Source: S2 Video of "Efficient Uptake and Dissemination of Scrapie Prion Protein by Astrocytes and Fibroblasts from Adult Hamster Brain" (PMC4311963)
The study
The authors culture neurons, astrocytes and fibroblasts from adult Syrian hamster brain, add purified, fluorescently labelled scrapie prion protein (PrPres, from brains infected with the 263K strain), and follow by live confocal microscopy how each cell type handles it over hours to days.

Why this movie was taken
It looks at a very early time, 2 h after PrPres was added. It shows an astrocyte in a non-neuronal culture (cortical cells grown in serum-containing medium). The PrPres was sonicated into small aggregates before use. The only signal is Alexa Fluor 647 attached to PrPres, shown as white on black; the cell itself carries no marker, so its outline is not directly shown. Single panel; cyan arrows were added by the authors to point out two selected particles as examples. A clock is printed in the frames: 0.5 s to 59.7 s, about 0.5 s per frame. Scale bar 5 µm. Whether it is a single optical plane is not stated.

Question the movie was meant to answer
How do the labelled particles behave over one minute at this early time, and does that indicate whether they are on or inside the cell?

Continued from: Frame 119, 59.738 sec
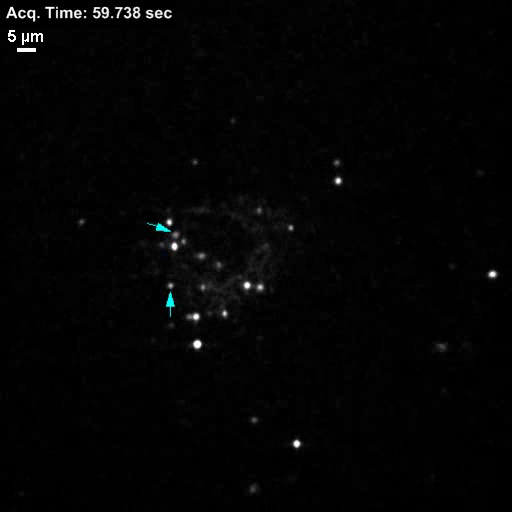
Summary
An astrocyte exposed to PrPres for 2 h appears to treat some aggregates as intracellular cargo: probably endosomes that motors pull along microtubules, stop and restart. The upper arrowed particle ran outward until about 3 s (net roughly 4 µm) and parked for over 20 s. It then returned in bursts from about 28 s, reaching 1 to 2 µm/s at 50 to 55 s, passed a stationary spot, and slowed between two bright particles beside the presumed nucleus by 59.7 s. The lower one moved inward from about 3 s to 15.5 s with one stall, turned back along its own path for nearly 3 µm until about 21.5 s, and rested for much of 22 to 49 s. It moved away and then back again between 50 and 55 s before parking. One member of a bright pair left its partner at about 20 s. Most bright particles, beside and far from the cell, never moved appreciably. Blurred particles that jumped or vanished were probably loose PrPres in the medium.

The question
Over one minute some particles make directed, stop-and-go runs, others stay fixed, and still others drift through focus. The movie answers the question partly. At least the two arrowed particles are probably inside the astrocyte. Their speeds (2.0, 8.0 and 51.2 s), restarts after long pauses (from 27.1 to 49.2 s) and the lower one's reversals (18.6, 51.2 and 53.2 s) fit microtubule motors, and motionless neighbours argue against drift or one shared flow. The loose particle followed at 27.1 s wandered with backtracks, unlike these runs. Uptake is still inferred: no membrane, endosome or microtubule is marked, surface carriage could explain the slower stretches, and several particles shifted in similar directions between about 34 and 40 s, so local flow may add to some movements. The fixed particles' location remains unknown.

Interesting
The brightest particles stay put while most travellers are dimmer, although some dim ones are equally fixed. Large aggregates may resist uptake or transport, or simply stick to the substrate, since equally bright fixed ones lie far from the cell. I am moderately sure of the pattern, not the cause. Adding size-sorted PrPres and quenching or stripping extracellular dye would test it.

The upper particle goes out, waits, then returns, and the lower one reverses three times, twice within a few seconds. One carrier may hold both kinesin and dynein, perhaps an early endosome still exploring the cytoplasm; vesicles given only dynein and a kinesin-3 reverse in this way (PMC10662051). The reversals are clear but the motors are guesses. Labelled tubulin and Rab5 or Rab7, nocodazole, and inhibition of each motor would test this.

A mottled haze persists around the presumed nucleus. It could be many aggregates too small to resolve, meaning that counting spots underestimates uptake, or lipofuscin-like autofluorescence in adult cells. I cannot choose. Compare unexposed astrocytes, or use another dye.

